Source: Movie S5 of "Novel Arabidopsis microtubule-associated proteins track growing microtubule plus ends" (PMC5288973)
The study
The authors examine two related Arabidopsis proteins, GPT1 and GPT2, testing whether they bind microtubules and filming GFP-tagged versions in living plant cells, in wild type and in mutants lacking other microtubule-associated proteins.

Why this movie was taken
EB1 proteins bind growing microtubule ends and, in animal cells, recruit many other proteins there. To test for dependence on EB1, GPT2-GFP was expressed in the eb1a eb1b eb1c triple knockout. The movie shows epidermal cells of seedling cotyledons. It is a single greyscale panel; bright signal is GPT2-GFP (GFP fused to the C-terminus, native GPT2 promoter). No separate microtubule marker is described for this line. Imaging was by spinning disk confocal microscopy; the methods give 2 s between images for interphase cells, but no clock is printed. The file has 60 frames. Scale bar 10 µm. The related figure legend names GPT1 in one place, apparently a slip; the movie caption says GPT2-GFP.

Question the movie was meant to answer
Where is GPT2-GFP found in cells without EB1, and how does its distribution change over time?

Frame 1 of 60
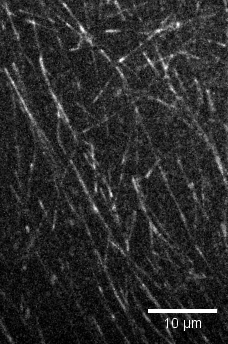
The outer cortex of a cotyledon epidermal cell holds an array of microtubules lying just under the plasma membrane, where they help guide cellulose deposition and so cell shape. From other work, these microtubules start from dispersed nucleation sites, often on existing microtubules, grow mainly at their plus ends and switch between growth and shrinkage. EB1 normally binds the young lattice behind a growing plus end and, in animal cells, recruits many partners there. This cell lacks all three EB1 proteins, so any GPT2-GFP that still gathers at growing ends must get there by another route, such as binding tubulin directly or through a different end-binding protein.

In this first frame, GPT2-GFP already lies along linear, gently curved elements, many roughly parallel and others crossing obliquely. They are almost certainly cortical microtubules, although no separate marker confirms it. EB1 is therefore not needed for this filament association. The protein is spread unevenly: faint stretches are interrupted by brighter streaks a few micrometres long or less, and some streaks are brightest at one tip and fade along the filament. These could be GPT2 enriched at growing ends, but overlapping microtubules, bundles or stable patches would look similar in a still. Whether the streaks advance will help distinguish these.

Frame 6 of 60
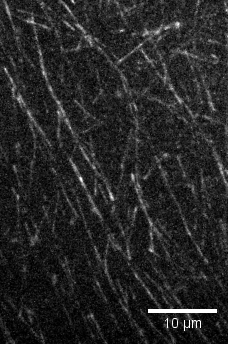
Microtubule ends are already moving in this cortex, and GPT2-GFP moves with them although EB1 is missing. The bright end of a filament in the middle of the array advances by about 0.7 µm between frames 1 and 6, and a bright streak low on the thickest track covers about the same distance. That is roughly 4 µm/min at 2 s per frame. Plus ends in wild-type cotyledon epidermis grow at about 7 µm/min and minus ends at only about 1 µm/min [PMC5443160], so growing plus ends fit best. On the long track beside the thick one, a streak travels the opposite way, so the array probably contains microtubules of both polarities. Five frames are few, but steady advance along a path is not what fixed patches or overlaps would do.

Other label behaves differently. One bright site in a group of crossing filaments near the top holds its place, like a stable patch or crossing. A short streak beside it shrinks toward one end until little more than a spot remains, which fits depolymerisation, although GPT2 unbinding could mimic it. An oblique filament near the centre nearly vanishes around frame 4 but is labelled again by frame 6, so its loss was a fluctuation in lattice label and not disassembly.

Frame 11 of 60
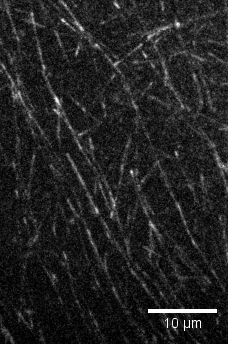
GPT2-GFP keeps riding on advancing microtubule ends without EB1. The bright end in the middle of the array moves on by about 0.6 µm between frames 6 and 11, the streak low on the thick track by about 0.8 µm, and the tip of a steep filament growing into a sparse part of the cortex by about 0.7 µm, or roughly 4-5 µm/min at 2 s per frame. These tips are sharp in front and fade backward along the filament, the shape expected when a protein prefers the newly built end and leaves the older lattice. On the long filament right of centre, a streak moves away from the lower end while several micrometres of label appear at that lower end within about two frames. The second change is too fast for growth, so GPT2 probably loaded onto lattice already there, or the filament came into focus.

The fixed bright site near the top has not moved, and faint label runs several micrometres beyond it. It therefore lies along a filament path and is not simply a filament end, perhaps marking a crossing, bundle edge or anchoring point. GPT2 thus shows three patterns without EB1: moving tips, weaker lattice and a fixed site.

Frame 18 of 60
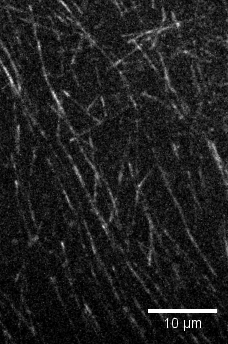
Several microtubules grow at once without EB1, each carrying GPT2-GFP at its leading end. An oblique filament extends across the long track, its end advancing about 1.2 µm between frames 11 and 18. A short oblique filament grows about 1.1 µm toward the thick track behind a compact bright tip, and the steep filament in the sparse region gains about 1.3 µm. At 2 s per frame these are 4.5-6 µm/min, a little below the plus-end rate reported for wild-type cotyledon cells [PMC5443160]. The bright tip keeps pace with each end while the older lattice behind it is dimmer, so this is tip tracking and not a spot left at an overlap. The filament in the middle of the array continues in the same way.

The crossing filament passes over the long track without stopping. Such encounters matter because crossovers are sites where plant microtubules can later be severed by katanin [PMC10095862]; no cut is seen here.

The faint filament beyond the fixed bright site near the top is clearest around frame 15, then loses label back toward that site by frame 18. Shrinkage to a crossing or anchored stretch would explain it, although fading GPT2 could look the same.

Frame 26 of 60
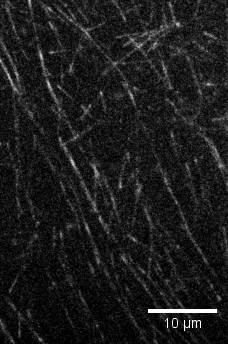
GPT2-GFP follows growing microtubule ends over longer distances in the EB1-deficient cortex. The oblique end that crossed the long track covers another 1.7 µm and reaches the thick track by about frame 25. The steep filament in the sparse region gains about 1.8 µm behind a bright tip, and a transverse filament grows about 1.4 µm toward the bundle formed by the upper part of the thick track. On the long filament right of centre, one bright end advances about 1 µm in one direction while another advances about 1.4 µm in the other. Motion both ways along one track cannot come from drift or refocusing and is best explained by antiparallel microtubules sharing it.

A short, steep filament left of centre shows changes at opposite ends. Its lower end advances about 1.2 µm across an oblique neighbour, while label at its upper end falls back. This fits treadmilling, known for Arabidopsis cortical microtubules, in which plus-end growth outlasts slow loss at the other end.

Label behind these moving ends remains weak and patchy. On the long track below the crossing it dips briefly near frame 26, as sparse lattice binding might, and nothing shows that the microtubule was cut.

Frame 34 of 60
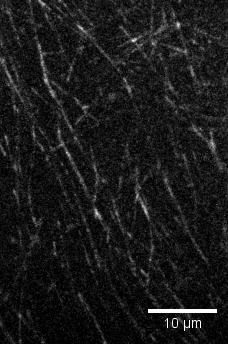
A growing microtubule crosses the thick track and carries GPT2-GFP through the encounter. The oblique end that had arrived there emerges on the far side by frame 28, and by about frame 32 it projects about 1.5 µm with a bright tip on the stub. Meeting the thick track therefore neither stops this microtubule for long nor strips GPT2 from its end. Growth slows around frames 32-34.

Elsewhere the tips of the steep filament in the sparse region, of a second steep filament descending beside the upper bundle, and of the transverse filament each advance about 1.5 µm, close to 5.5 µm/min at 2 s per frame. The last reaches the bundle around frame 34. On the long filament right of centre, two bright ends again move in opposite directions by 1.2-1.3 µm. A bright spot on a filament near the top also advances by almost 1 µm, so it is another moving end and not a new contact.

Contacts brighten too. The streak climbing the thick track reaches the place where a second filament converges at about frame 33, and the site becomes brightest then. An arriving GPT2-rich tip, added to the signal of overlapping lattice, explains this without a special attraction to junctions.

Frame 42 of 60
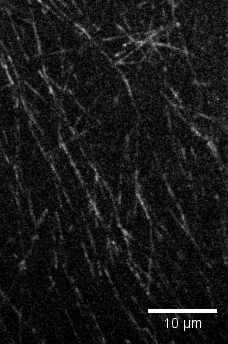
Cortical microtubules keep growing into their neighbours without EB1, with GPT2-GFP at the advancing ends. The steep filament beside the upper bundle lengthens downward by about 1.4 µm and meets an oblique neighbour around frame 41, roughly 5 µm/min at 2 s per frame. Another short filament grows down to the long track behind a bright tip and touches it around frames 36-38; the contact flares as that tip arrives. The stub beyond the thick track also lengthens, by about 1.4 µm, until it meets the next oblique track around frames 40-42.

The transverse filament reaches the bundle at about frame 34 and starts to project on its far side by frame 42. These microtubules cross or meet others at steep angles and mostly continue, which builds crossovers into the array.

The bundle itself thins to a gap of one or two micrometres around frames 40-42, with two strands side by side below it. It therefore probably contains several microtubules, one of whose ends may lie at the gap; shrinkage, severing or GPT2 release could also explain it. In the crossing cluster near the top, a streak moves outward by about 0.9 µm, so some filaments are growing away from this site.

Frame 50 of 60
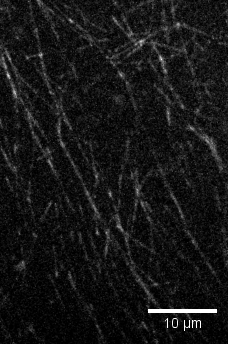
Growing microtubule ends account for much of the change at GPT2-rich contacts. The steep filament that had met an oblique neighbour carries on and reaches the thick track at about frame 49. The junction brightens around frames 47-49 and dims afterwards, as expected if a GPT2-rich tip arrives and then no longer adds its signal.

Across the bundle, the transverse filament projects farther on its far side. Its tip advances from less than 1 µm beyond the crossing to about 2 µm by frame 50, near 5 µm/min at 2 s per frame, with a bright end. Label on the near side is faint and intermittent, so the stub is the growing front of a longer microtubule and not a remnant. In the sparse region, the tip of the steep filament gains almost 2 µm as an oblique filament grows toward the same place, both with bright ends.

The gap in the bundle is labelled again by about frame 46. Lattice rebinding, refocusing or regrowth along the path could each restore it. In the crossing cluster near the top, the central site and the fixed spot persist while a streak moves outward by about 1 µm. Filaments growing away from a lasting centre suggest local nucleation, though crossing microtubules could give the same pattern.

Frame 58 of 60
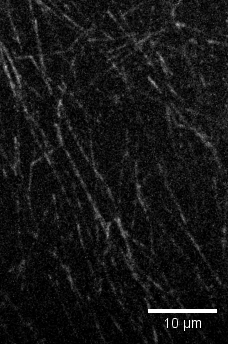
A microtubule grows off the upper bundle toward the small transverse filament, carrying GPT2-GFP at its leading end. Its bright tip leaves the side of the bundle around frame 50, stands clear by frame 54 and reaches the transverse filament by about frames 57-58, having advanced roughly 2 µm, or 6-8 µm/min at 2 s per frame. The strand behind it remains joined to the bundle, so this is growth away from the bundle, either a branch or a neighbour splitting off. It does not start at the transverse filament.

The transverse filament's own tip advances slowly farther out, while label behind it comes and goes. A bright tip, with weaker and unsteady lattice signal behind it, is the common pattern here.

The crossing cluster near the top has become star-shaped, with streaks pointing outward and bright at their outer ends, and one of them moves out by about 1 µm. This supports microtubules growing away from the centre. The central site dims at frame 58, but one dim frame cannot show that the site has been lost; the fixed spot beside it persists. On filaments right of the thick track, advancing streaks and faint lattice make broken lines look more continuous.

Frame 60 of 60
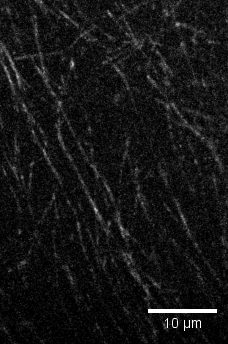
The strand that grew to the transverse filament loses the label on its outer end. It still touches the transverse filament at frame 59, but by frame 60 its label starts more than 1 µm farther back, beside the bundle. A microtubule that met an obstacle may have switched to shrinkage, but this exceeds what 2 s allows at the reported 19 µm/min [PMC5443160], so GPT2 release or refocusing probably contributes. The transverse filament meanwhile shows label straight across the bundle, a stretch of several micrometres in one frame, so weak lattice label again appears faster than a microtubule could grow.

Nearby, a faint short filament condenses into a compact GPT2-rich spot about 1 µm long, perhaps a shrinking remnant that stays in place. The central site of the crossing cluster brightens again at frame 59, so its dimming was temporary.

These last two intervals are too short to follow growth, but the movie as a whole does: GPT2-GFP keeps moving with advancing filament ends over many frames without EB1. It also binds the lattice more weakly and marks a few lasting sites.

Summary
Cortical microtubules beneath the plasma membrane form a dynamic array that helps guide cellulose deposition. GPT2-GFP marks filaments that are almost certainly these microtubules, although this movie has no separate marker. At 2 s per frame it covers about 2 min.

GPT2 is brightest at advancing filament ends and weaker along the lattice behind them. Moving tips are visible from the first frames and throughout. One on a steep filament in a sparse region travels about 9 µm (frames 2-56), and another near the top about 6 µm (frames 11-58). Most advance at about 3.5-6 µm/min, in both directions, even on one track (frames 14-45). Tips pass over other filaments and keep their label (frames 11-34), and contacts flare as tips arrive (frames 33, 36-38, 47-49). Lattice label is patchy and can vanish and return within a few frames. Mean signal falls to about half by the end, probably mainly from bleaching.

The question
The movie answers this well. Without EB1, GPT2-GFP lies along filaments, concentrates at ends that advance, and persists at a few fixed sites. Over time the bright tips move, sharp in front and fading over a micrometre or two behind, so most streaks are growing-end comets. Their speed suits plus ends, which in wild-type cotyledon cells grow at about 7 µm/min against about 1 µm/min for minus ends [PMC5443160]. Growth rate is also unchanged in an *eb1a eb1b* double mutant [PMC6124560]. EB1 is therefore not required for GPT2 to track growing ends; direct recognition of the end or recruitment by another end-binding protein remain possible.

In the paper's wild-type cotyledon movie, GPT2-GFP is also enriched at leading ends of tubulin-labelled microtubules. I compared only a few ends, so I cannot say whether losing EB1 weakens the enrichment.

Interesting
1. Opposite-moving tips share one filament right of centre (frames 14-45), which suggests antiparallel microtubules in a bundle. My confidence is high that tips move both ways, moderate that they share a bundle. Image GPT2 with a tubulin marker and compare polarity in wild type and *eb1* mutants.

2. A crossing cluster near the top becomes star-shaped, with streaks moving outward (frames 27-59), beside a bright site that stays fixed from frame 1 to 60. It could be a nucleation centre, an anchor or a set of overlaps. Outward motion and persistence are fairly certain, the cause is not. Image GPT2 with a γ-tubulin complex marker.

3. Lattice label comes and goes along the same path (upper bundle, frames 40-46; transverse filament, frames 50-60), faster than growth allows. GPT2 may exchange rapidly on the lattice. My confidence is low to moderate, since focus, noise and bleaching could mislead. Combine FRAP of GPT2 at tips and on lattice with a tubulin marker.

4. A short filament's upper end recedes as its lower end advances (frames 18-26), suggesting treadmilling without EB1. My confidence is moderate. Measure both ends with labelled tubulin in wild type, *eb1* and *gpt* mutants.

